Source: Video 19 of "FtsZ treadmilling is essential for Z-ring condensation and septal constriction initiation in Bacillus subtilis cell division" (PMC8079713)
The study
The authors image division proteins in live Bacillus subtilis and use drugs and mutants to ask what treadmilling of the cytoskeletal protein FtsZ does at different stages of division. FtsZ forms the Z-ring at mid-cell; PBP2B is a septal cell-wall synthesis enzyme (transpeptidase).

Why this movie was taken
It belongs to a two-colour version of the drug assay. Strain SH212 carries GFP-FtsZ (green), expressed at a low level from an extra gene copy, and HaloTag-PBP2B labelled with JF549 dye (magenta); overlap looks white. Cells lie in a microfluidic chamber with flowing medium, first without drug, then with PC190723 (PC19, labelled "+PC19"), an FtsZ inhibitor that stabilises its filaments and stops treadmilling. The printed clock (read as h:min) runs from -00:31 to 00:39, about 1 min per frame; zero is presumably the switch to, or arrival of, drug. Scale bar 5 µm. Growth medium and temperature are not stated for this movie.

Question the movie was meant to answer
After PC19 is added, what happens to individual division rings, and does it relate to how much PBP2B each ring contains at that time?

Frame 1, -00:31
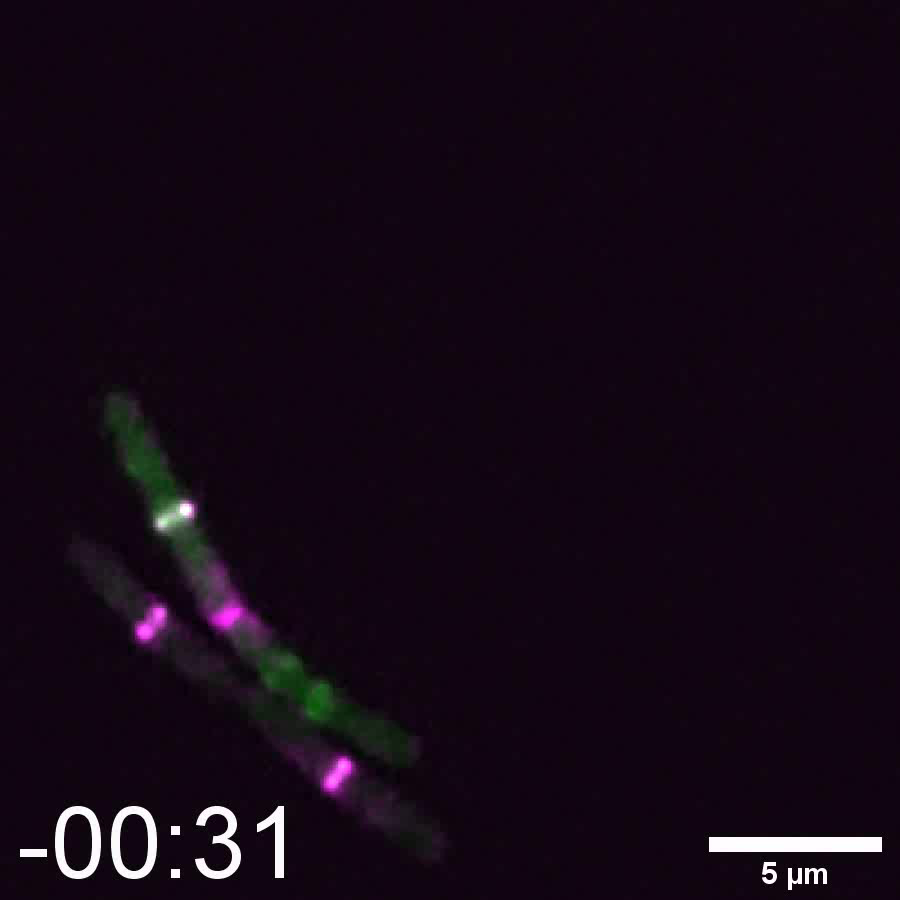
Bacillus subtilis divides by assembling FtsZ, a tubulin-like GTPase, into membrane-attached filaments at mid-cell. Other work shows that these filaments treadmill, adding subunits at one end and losing them at the other, which helps gather scattered filaments into a tight Z-ring. The ring then recruits PBP2B, which crosslinks new peptidoglycan as the septum grows inward. PC19 will freeze treadmilling, testing whether rings that already hold PBP2B can continue without it while younger rings cannot.

Before drug, two short chains contain division sites at apparently different stages. In the upper chain, one site carries both GFP-FtsZ and PBP2B, brightest at the two cell edges, as expected for a ring seen side-on that has matured but narrowed little. Further along, a PBP2B-rich band with little GFP-FtsZ is probably a late or finished septum from which FtsZ has left. Beyond it, GFP-FtsZ forms broader, fainter structures without clear PBP2B, probably filaments still condensing into an early ring.

The lower chain has two strong PBP2B bands but almost no GFP anywhere, even in its cytoplasm. Its cells probably express little of the extra GFP-FtsZ copy, so unlabelled native FtsZ may well be present there. PBP2B is therefore the safer guide to stage in that chain.

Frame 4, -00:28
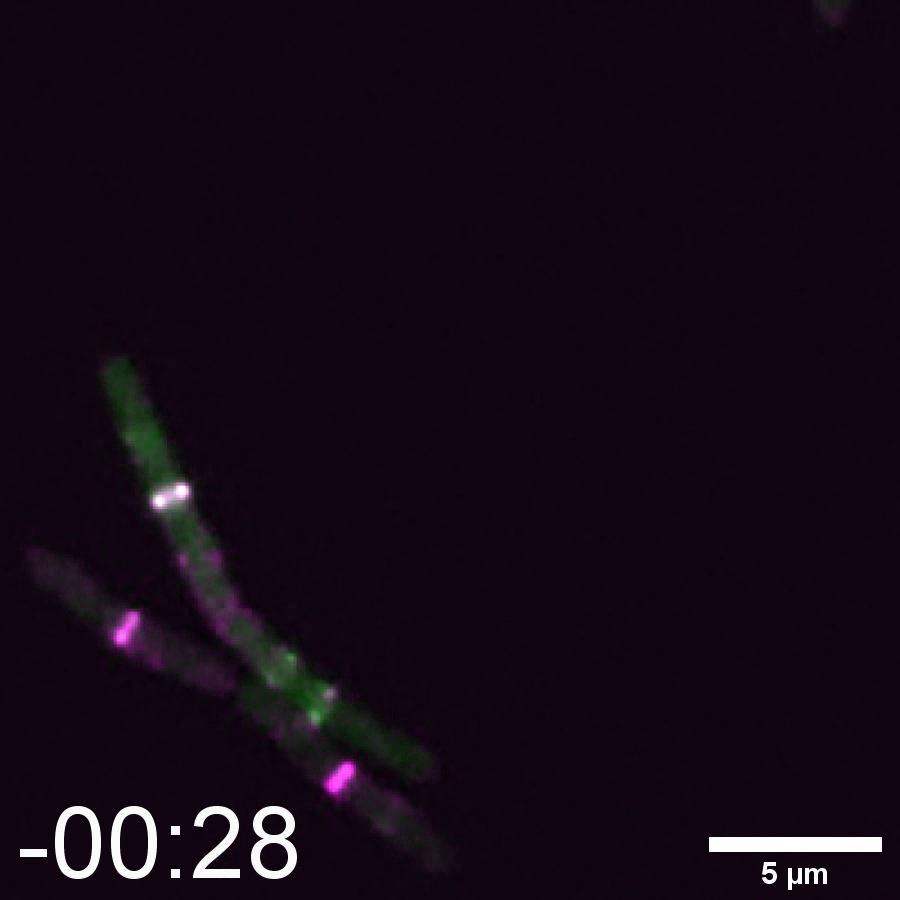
Without drug, division is proceeding in step with each site's age. At the presumed late septum in the upper chain, PBP2B fades minute by minute until little more than a faint membrane signal remains, while neighbouring bands stay bright. That rules out simple bleaching and fits synthases dispersing after septum completion, so the earlier staging holds.

In the cell beyond it, GFP-FtsZ has sharpened into two band-like structures about 1.5 µm apart, with brighter spots at the cell edges. They may be parts of one early assembly that treadmilling has not yet merged, although that is far apart for a single ring, and slightly better focus may contribute to the sharpening. A faint PBP2B overlap there is too weak to call recruitment.

The mature upper ring keeps both proteins, with PBP2B somewhat stronger relative to GFP-FtsZ. In the lower chain, one PBP2B band changes from two edge spots to a more continuous bar, perhaps as its septum closes inward. The two halves of that chain bend apart between the bands, suggesting an older, already completed septum acting as a hinge.

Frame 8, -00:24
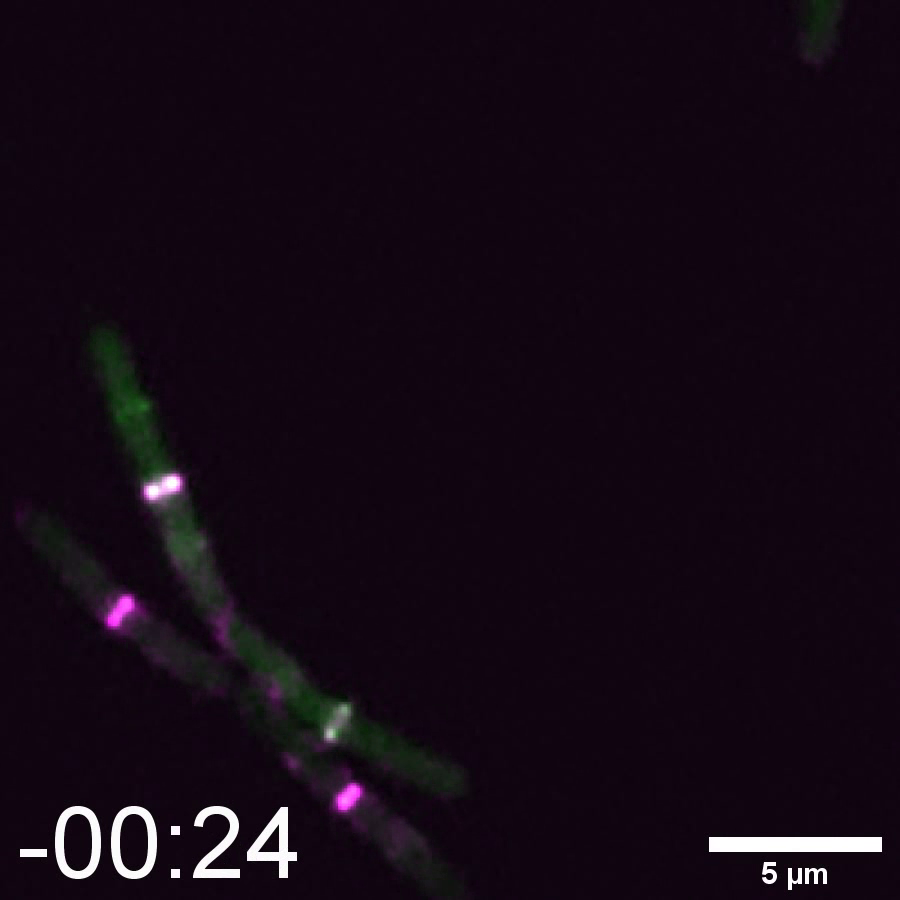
FtsZ in the far cell of the upper chain is completing the condensation that the drug will later challenge. Of its two GFP-FtsZ bands, the one nearer the old septum fades in place over about three minutes, while the one nearest mid-cell tightens into a single ring with paired edge spots. The lost band does not slide across, so its filaments probably disassembled and their subunits joined the surviving ring, although partial merging by treadmilling is possible at this frame rate. PBP2B signal now overlaps that ring, suggesting recruitment is starting, still far below the mature ring's level.

At the mature ring, the edge spots draw slightly closer together, consistent with early constriction but near the resolution limit. A weak GFP-FtsZ focus midway along the adjoining end cell may mark assembly at a future daughter's division site. Both chains also lengthen, so growth continues. The lower PBP2B bands alternate between bars and paired spots, so the earlier bar-like change was weak evidence for septum closure.

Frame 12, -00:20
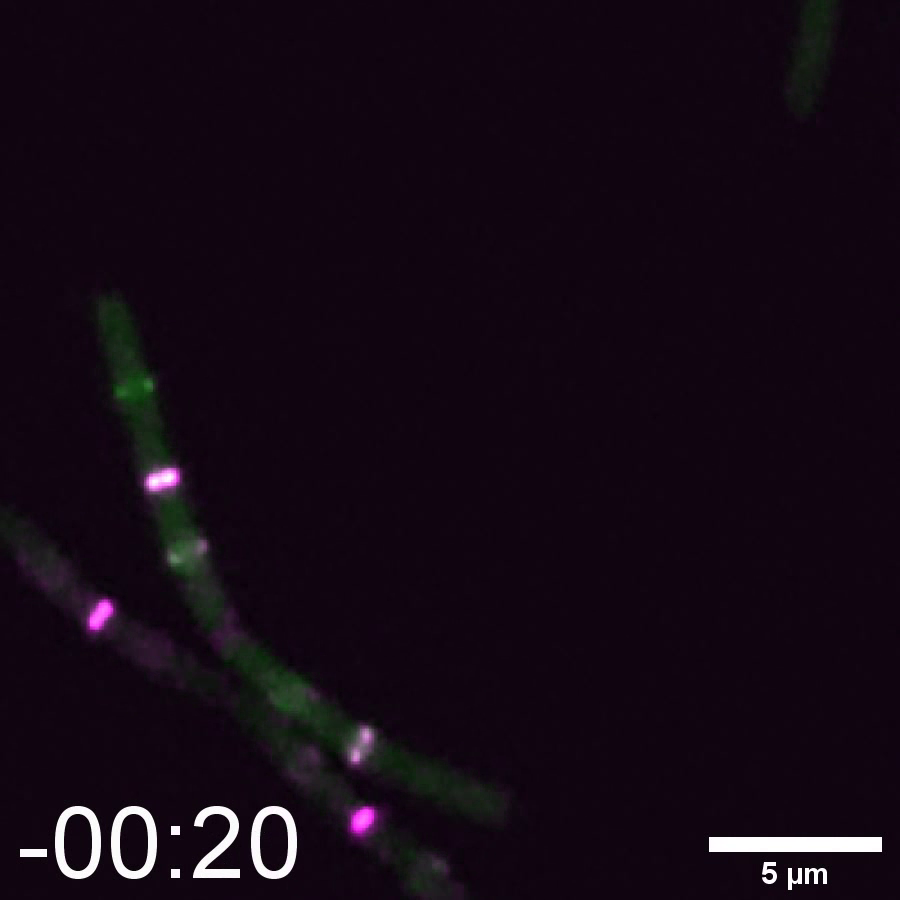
FtsZ is starting the next round of division before the current one is finished. On both sides of the mature ring, GFP-FtsZ has gathered near the midpoints of the two future daughters. The faint focus in the end cell has become a band with paired edge spots and no clear PBP2B, which supports the earlier guess. Its counterpart condensed from haze over two to three minutes and already shows faint PBP2B. Overlapping rounds fit fast growth, since the upper chain lengthened by roughly a tenth in four minutes.

The far ring is maturing: PBP2B gains on GFP-FtsZ at its edge spots, strengthening the case for recruitment. GFP-FtsZ haze between this ring and the old septum is probably an unstable early assembly; it has not become a ring.

In the mature ring, GFP-FtsZ weakens relative to PBP2B as the edge spots crowd together, consistent with constriction. One lower-chain PBP2B band also shortens toward a compact spot, perhaps because its septum is closing, though its earlier shape changes call for caution.

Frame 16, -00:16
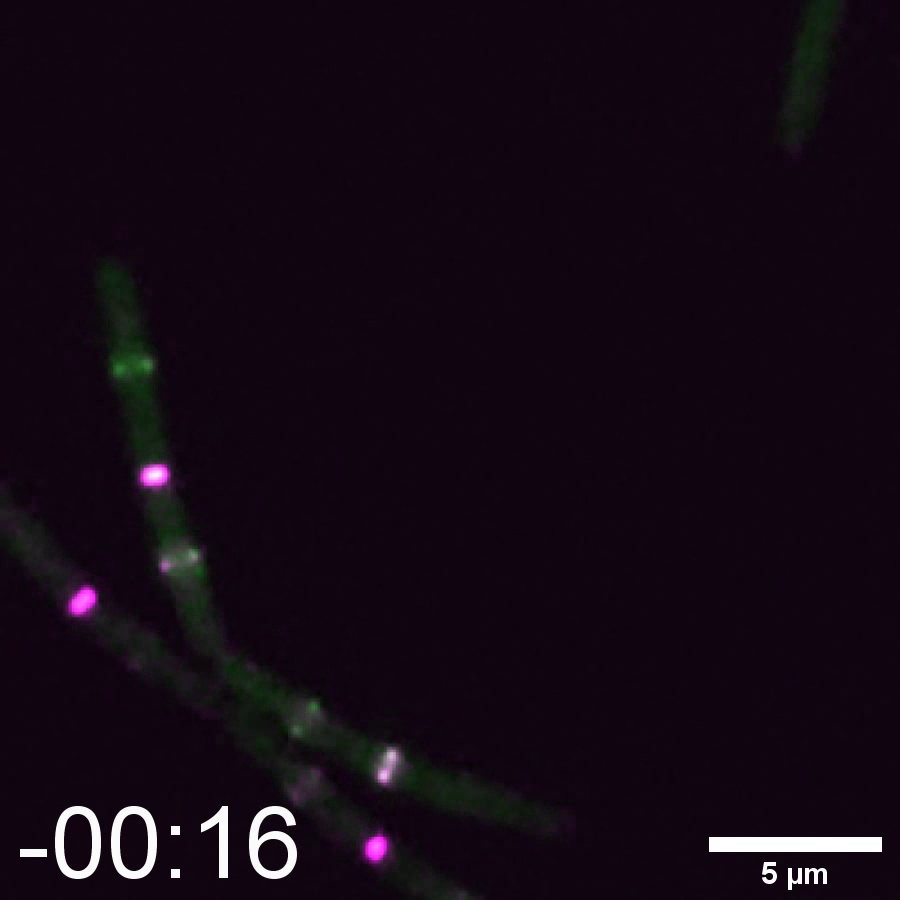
FtsZ at the mature ring in the upper chain is now being carried inward as the septum closes. Its two edge spots merge into one compact GFP-FtsZ focus, while the PBP2B signal still spreads wider around it. That would fit FtsZ riding the leading edge of ingrowth with synthases around and behind it, but PBP2B is recorded at the display maximum here, which broadens it, so the layering is not established. The lower chain's PBP2B bands also become shorter and rounder, strengthening the case for closure there.

I earlier called the haze between the far ring and the old septum unstable, but it has condensed into a weak ring with paired edge spots. It lies near the middle of a future daughter, so it probably belongs to the next division round.

PBP2B recruitment still lags FtsZ assembly: the end-cell ring remains almost purely GFP-FtsZ, while the younger ring on the other side of the constricting septum has flickering PBP2B spots. The chain therefore offers rings at several stages before drug arrives.

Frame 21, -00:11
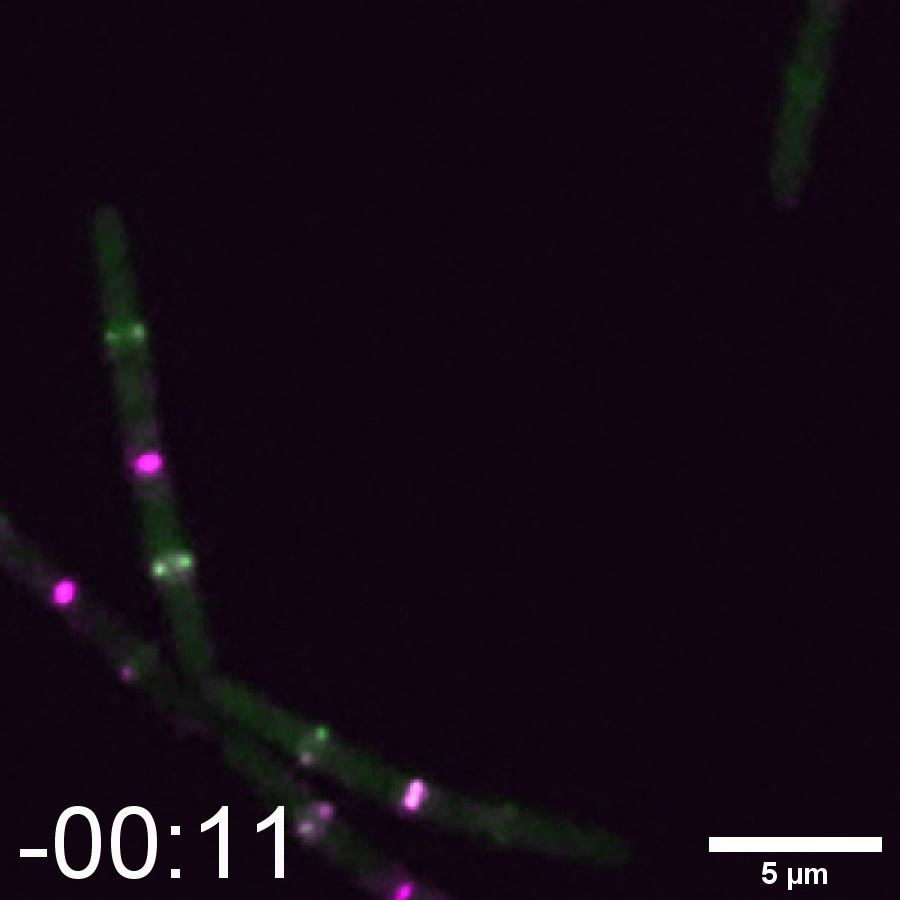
FtsZ is leaving the closing septum in the upper chain ahead of the synthase. Over about five minutes, GFP-FtsZ fades from its compact centre until PBP2B is almost alone, while the neighbouring ring brightens, so bleaching is not the cause. FtsZ filaments probably disassemble once the ring becomes very small, freeing subunits for new rings while PBP2B finishes the wall. This supports my reading of the earlier PBP2B-rich, FtsZ-poor band as a late septum.

The neighbouring ring now has strong paired GFP-FtsZ spots with some PBP2B. The far ring shifts further toward PBP2B, and its edge spots draw into a shorter bar, so constriction has probably begun. Beyond it, faint GFP-FtsZ haze gathers and wavers in the end cell, not yet a ring.

The lower chain's old septa shrink to small PBP2B foci while weaker PBP2B spots appear at new sites between them. One of these sites also carries GFP-FtsZ, so that chain does express some of the labelled copy.

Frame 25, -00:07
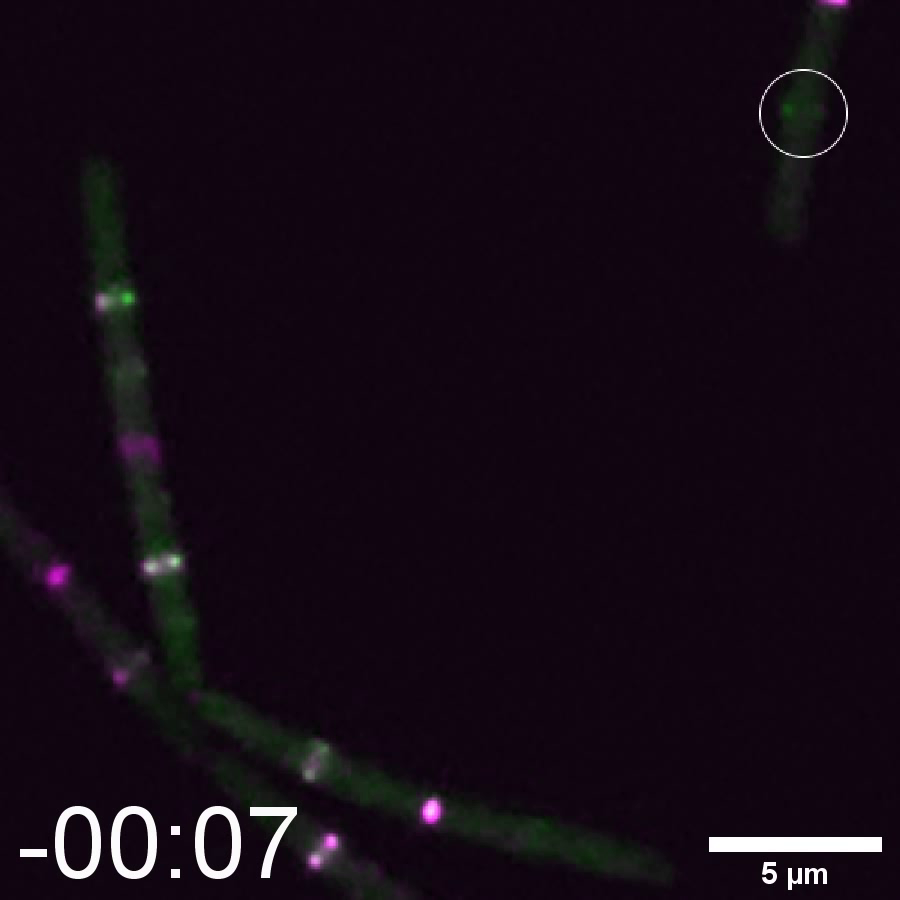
PBP2B is now leaving the upper chain's closing septum, several minutes after FtsZ did. Over four minutes its bright focus fades and becomes a weak band across the cell width, while nearby sites keep their signal. Synthases are probably released into the membrane of the finished septum, as at the earlier late septum, and may be reused at younger sites.

The end-cell ring, which held only a trace of PBP2B before, gains it steadily: both edges carry it by -00:09, and by -00:07 it is about as bright as GFP-FtsZ at one edge. Clear recruitment thus follows FtsZ condensation by ten minutes or more. The ring beside the older septum also shows steadier overlap, and one lower-chain site gains PBP2B at both edges. The far ring shrinks from a bar to a compact, PBP2B-rich focus, strengthening the case for constriction.

In the separate cell, which the authors circle, GFP-FtsZ haze gathers into faint paired edge spots without clear PBP2B. This very young ring is a useful test case as drug approaches.

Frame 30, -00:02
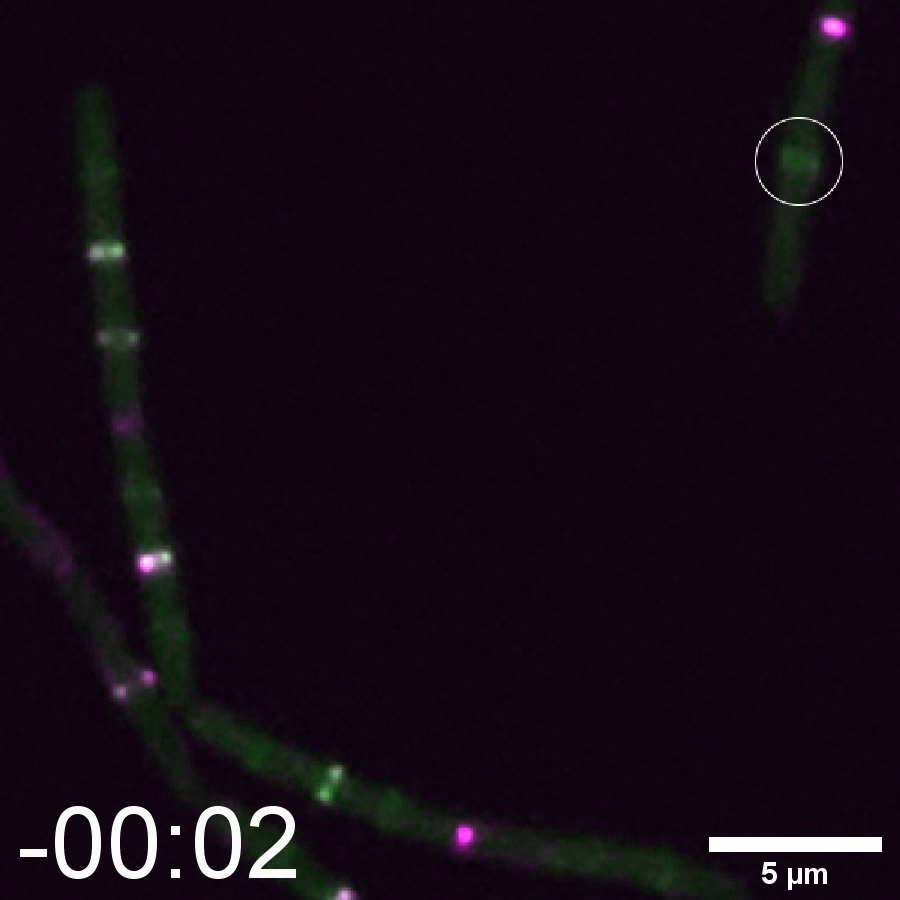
On the eve of drug, FtsZ is still building rings for the next division round. Between the end-cell ring and the recently finished septum, GFP-FtsZ haze condenses over about two minutes into a narrow band with paired edge spots and a trace of PBP2B. Across that septum, fainter haze gathers at the corresponding position.

Two rings have begun to constrict before the drug arrives. At the ring nearer the bend, PBP2B gains on GFP-FtsZ; there and at the end-cell ring, the edge spots draw from nearly 0.6 to 0.5 µm apart. The far ring has lost nearly all its GFP-FtsZ while its compact PBP2B focus persists, repeating FtsZ's earlier departure ahead of the synthase. A lower-chain PBP2B focus spreads and fades, consistent with septum completion, while a younger site there strengthens at both edges.

Beyond the bend, GFP-FtsZ brightens faster than PBP2B, so FtsZ now dominates that ring, yet its PBP2B is not lost and recruitment is probably continuing. In the circled cell, GFP-FtsZ accumulates but fluctuates between a band and a broader patch, without clear PBP2B. It will probably meet the drug incompletely condensed.

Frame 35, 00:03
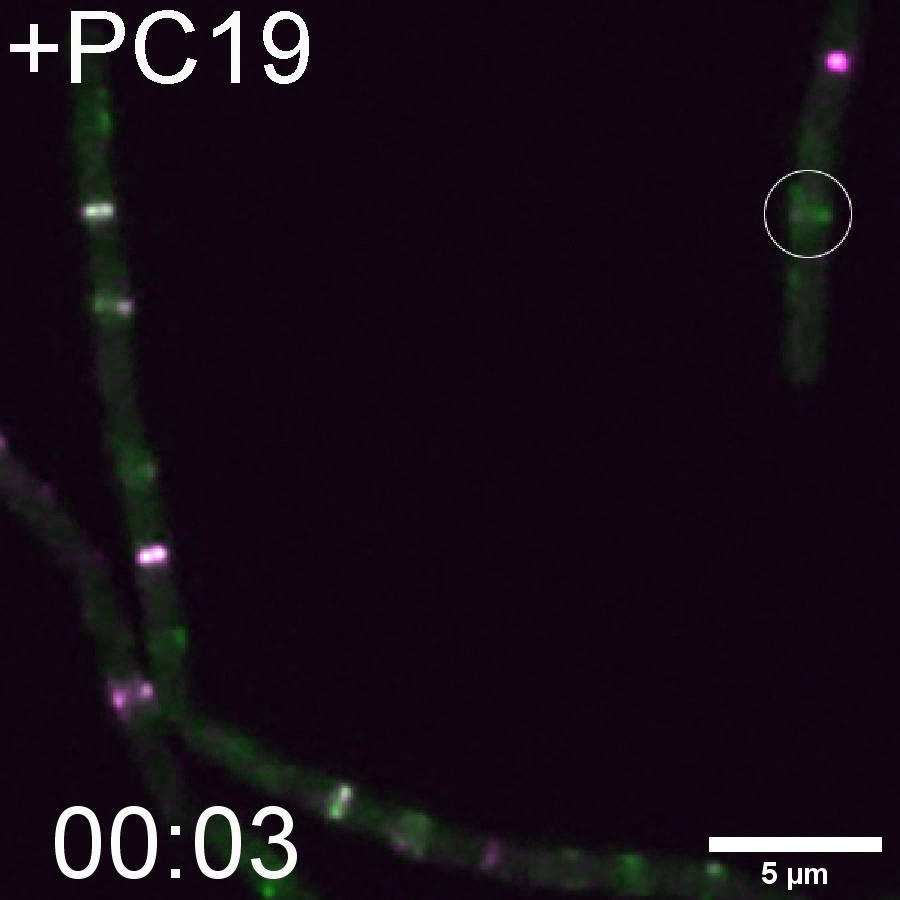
PC19 now appears to be taking hold of FtsZ. Within one to three minutes of zero, previously diffuse GFP-FtsZ condenses into discrete foci away from mature rings, more than doubling their number: in the end cell, beside the bend and along the far end of the chain, often at one cell edge. PC19 stops treadmilling within seconds in other work [PMC10994842], so filaments probably nucleate locally and cannot move together. Frames a minute apart cannot show the arrest itself.

In the circled cell, GFP-FtsZ briefly resolves into paired edge spots around zero, then becomes a lopsided patch with extra spots nearby and little PBP2B. Condensation has perhaps stalled there, though this site fluctuated before drug.

The other rings meet the drug with graded PBP2B: most nearer the bend, then the end-cell ring, less at the lower-chain site and the ring beyond the bend. The young ring below the end-cell ring gains some in these minutes, mostly at one edge, still about three times the circled site's level. Edge spots keep drawing together at the end-cell ring, nearer the bend and, slightly, beyond it. The far septum's PBP2B focus disperses by zero, probably marking normal completion before the drug acted.

